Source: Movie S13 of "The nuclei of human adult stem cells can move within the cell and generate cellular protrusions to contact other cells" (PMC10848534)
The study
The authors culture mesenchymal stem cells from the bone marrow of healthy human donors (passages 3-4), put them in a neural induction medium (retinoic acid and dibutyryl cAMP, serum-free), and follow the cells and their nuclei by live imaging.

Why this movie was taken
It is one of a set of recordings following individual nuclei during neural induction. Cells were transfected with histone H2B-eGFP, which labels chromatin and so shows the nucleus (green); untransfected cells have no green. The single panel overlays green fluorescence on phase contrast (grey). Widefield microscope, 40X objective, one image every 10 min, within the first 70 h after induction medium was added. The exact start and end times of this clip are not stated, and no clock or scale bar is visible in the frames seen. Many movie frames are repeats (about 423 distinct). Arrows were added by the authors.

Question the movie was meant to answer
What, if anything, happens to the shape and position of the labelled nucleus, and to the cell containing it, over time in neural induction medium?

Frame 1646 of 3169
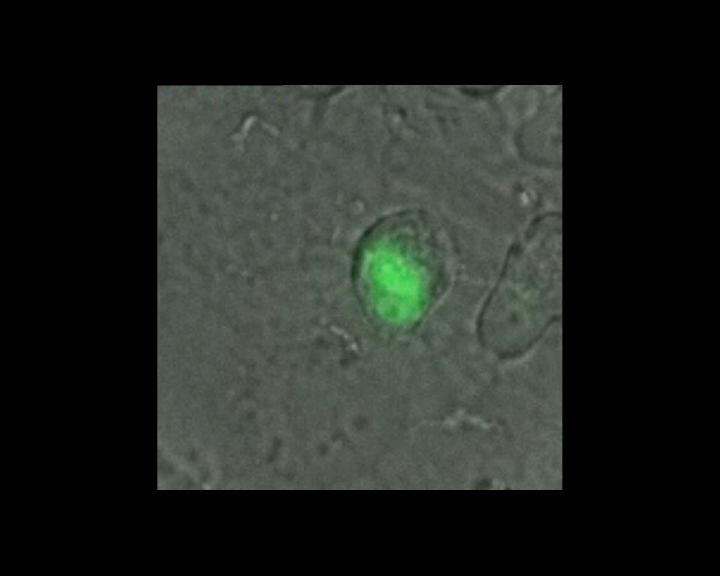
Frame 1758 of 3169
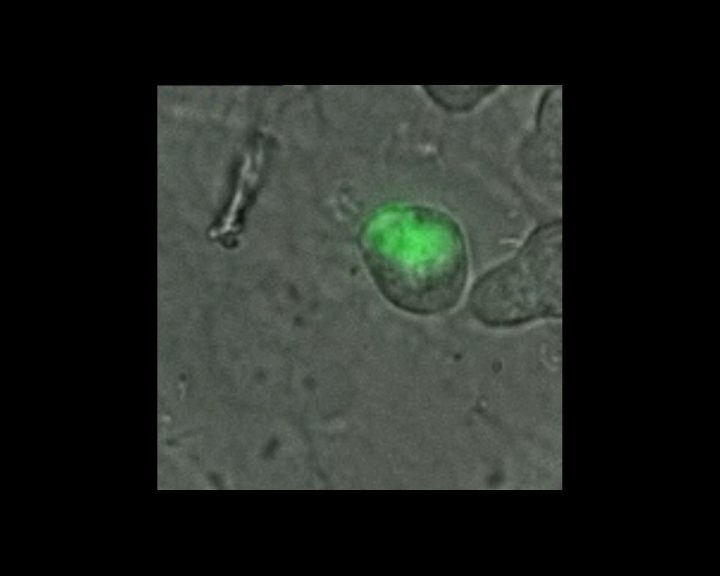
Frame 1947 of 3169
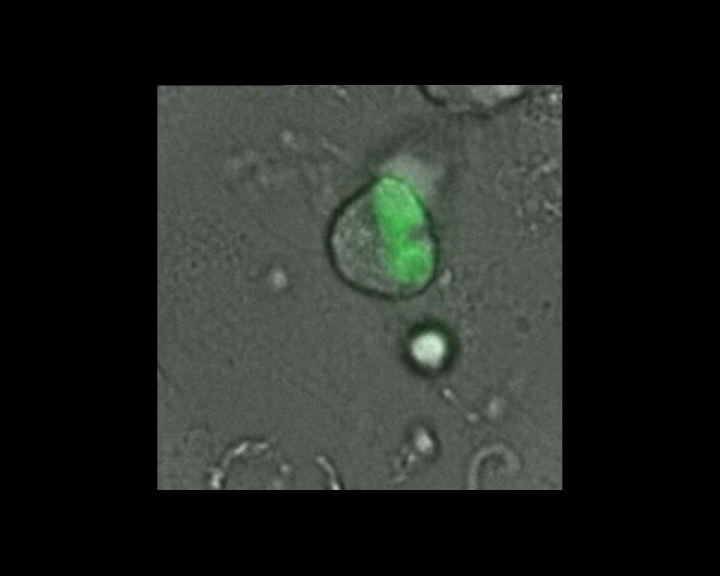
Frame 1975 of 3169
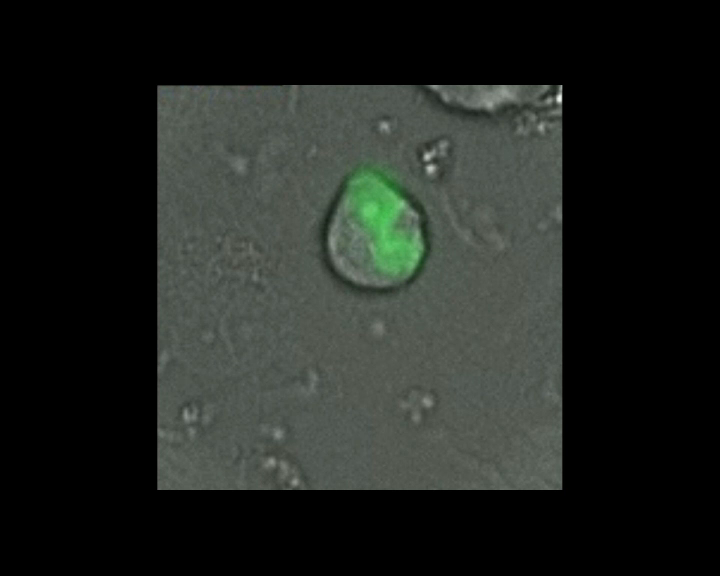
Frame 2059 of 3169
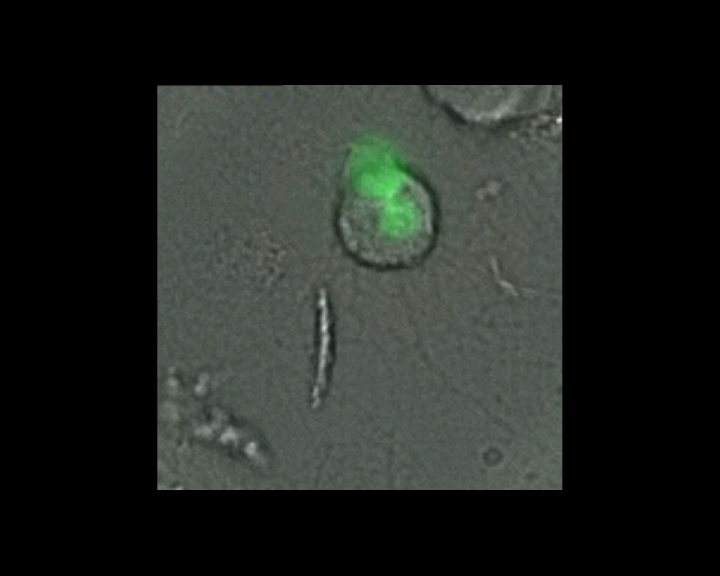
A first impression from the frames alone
A cleft containing cytoplasm holds the nucleus in two lobes under a smooth cell margin, without mitosis. Seen: two unequal lobes joined by an H2B bridge persist for about 7 h while the cell turns and the neighbour touches and leaves. At 1899-1975 the notch contains granular, H2B-poor material and the cortex over it is mostly smooth. Inference: a perinuclear actin, vimentin or microtubule ring, a centrosome-Golgi cluster lodged in the cleft, or a local weak patch of lamina could hold it. This resembles lobed nuclei of other cell types in outline only. A retained pre-existing fold from the earlier crease is another possibility.

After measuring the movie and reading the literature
Two-lobed nucleus is already the paper's result
In the one cell followed here, a stem-cell nucleus in neural medium pinches into two connected lobes with no sign of division, but the source paper already reports this for the same cell, and nothing in the movie shows what makes or holds the notch.

What holds the nucleus in two lobes cannot be tested here: the movie carries only chromatin and phase contrast, in two dimensions, for one cell. What can be checked is the shape.

A flat mesenchymal stem cell given retinoic acid and cyclic AMP rounds up and pushes its nucleus to one side. Later the nucleus pinches into a large and a small lobe joined by a chromatin bridge. I measured the waist as a fraction of the narrower lobe. There was none (1.00) in the flat and bean-shaped stages. The median was 0.63 over frames 1717-2060, some 7.6 h. The result survives changes of threshold, and total histone signal shows no trend, so one nucleus changed shape. No condensing or separating chromosomes were seen. The notch is poor in histone signal and textured, like cytoplasm, under a mostly smooth margin.

Some measurements limit this. The waist almost disappears at 1759-1825 (0.86-0.96), by viewing angle or real shallowing. Onset takes about 0.5 h in this movie but about 1.25 h in the coarser-sampled fluorescence-only version, S14.

The same measure finds a waist in 2 of 2 other cells shown by the authors as lobed or tailed (S6 and S12, in 76% and 61% of images) and in 0% of images of one tail-less nucleus (S7). The non-induced control, S1, has a median of 0.98, but 7% of its images score low in an untracked run, so it is not a clean negative.

My guess for the holder is microtubules or vimentin around a deformable nucleus. Tubulin rims the domains of fixed cells of this kind in Fig. 3, nocodazole blocks retinoic-acid lobulation in HL-60 cells, and vimentin rings dent nuclei in RPE1 cells. Against it, nocodazole does not restore misshapen nuclei in a breast cancer line, and no band at the waist is identifiable in Fig. 3. A retained early crease is weakened by about 22 h without a waist, but bright internal lines just before lobing keep it alive.

The source paper already reports the result. Fig. 6 prints this very cell, and the text calls the event a second remodelling sequence of about 5 h and follows it into a tailed nucleus. Fig. 2 shows lobed nuclei in 3D. The same group described lobed nuclei with bridges in 2022. The only leftover is that the cleft opens towards the margin in two windows. It rests on one cell, judged by eye, and both flanks are indented at other times.

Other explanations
(1) Simple curved nucleus seen edge-on: about 10% for the whole interval. Against: two-sided waist from 1987; confocal 3D of other cells in this condition shows true lobes (Fig. 2B,C). For: the waist nearly vanishes at 1759-1825. No 3D of this cell exists. (2) Two separate or overlapping nuclei: about 2%; one nucleus is traced throughout with an H2B-positive bridge. (3) Mitosis or failed division: about 2%; no condensation, no signal change, at 10-min sampling. (4) Retained early crease: about 20%. For: a bright fold at S14 301-451, bright internal lines later, and a line across the nucleus at S14 1573-1585 just before lobing. Against: no waist for about 22 h, when the concavity faced the cytoplasm. The nucleus could have turned, so not excluded. (5) Centrosome/Golgi in the cleft: about 15%. For: HL-60 lobes often surround the centrosomal region. Against, weakly: the cleft faces the margin in two windows. (6) Actin ring: about 10%. Fig. 3 shows punctate F-actin in fixed cells; cytochalasin D does not block HL-60 lobulation. (7) Local lamina weakness: about 10%, not testable; Fig. 2E shows lamin A/C over a lobed nucleus with no gap I could identify.

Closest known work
Nearest: PMC10848534 (opened), the source: same cell, same lobing, no mechanism tested. Next: PMC9712539 (opened at passages), same group 2022: H2B-GFP nuclei of the same cell type form lobed nuclei joined by nucleoplasmic bridges without fusion; no holder of the waist in the passages read. What is left as new is only the side on which the cleft opens, in one cell. Mechanism leads, different cells: PMC516025 (opened at passages), retinoic acid lobulates HL-60 nuclei, blocked by nocodazole, not by cytochalasin D, with the centrosomal region often between lobes, over days. PMC6590062 (opened at passages), transient vimentin rings deform RPE1 nuclei during re-adhesion. PMC11647624 (opened at passages), vimentin gathers in concavities of dysmorphic cancer nuclei; actin and microtubule drugs do not restore shape. PMC4796365 (abstract in search only), perinuclear Arp2/3 actin deforms dendritic-cell nuclei in constrictions.

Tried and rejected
The first waist script returned no output; rewritten. A check stopped with a missing-file error at its last frame, after the quoted values were printed. Checked repeated frames, threshold and total signal. Two nuclei and mitosis rejected. A steady uninterrupted waist rejected (1759-1825). An earlier claim of onset within about 0.5 h was widened to 0.5-1.3 h because S14 gives a slower change. The S1 control was not tracked, so its 7% of low scores stays unexplained. Nuclear and cell rotation were not separated in this cell.

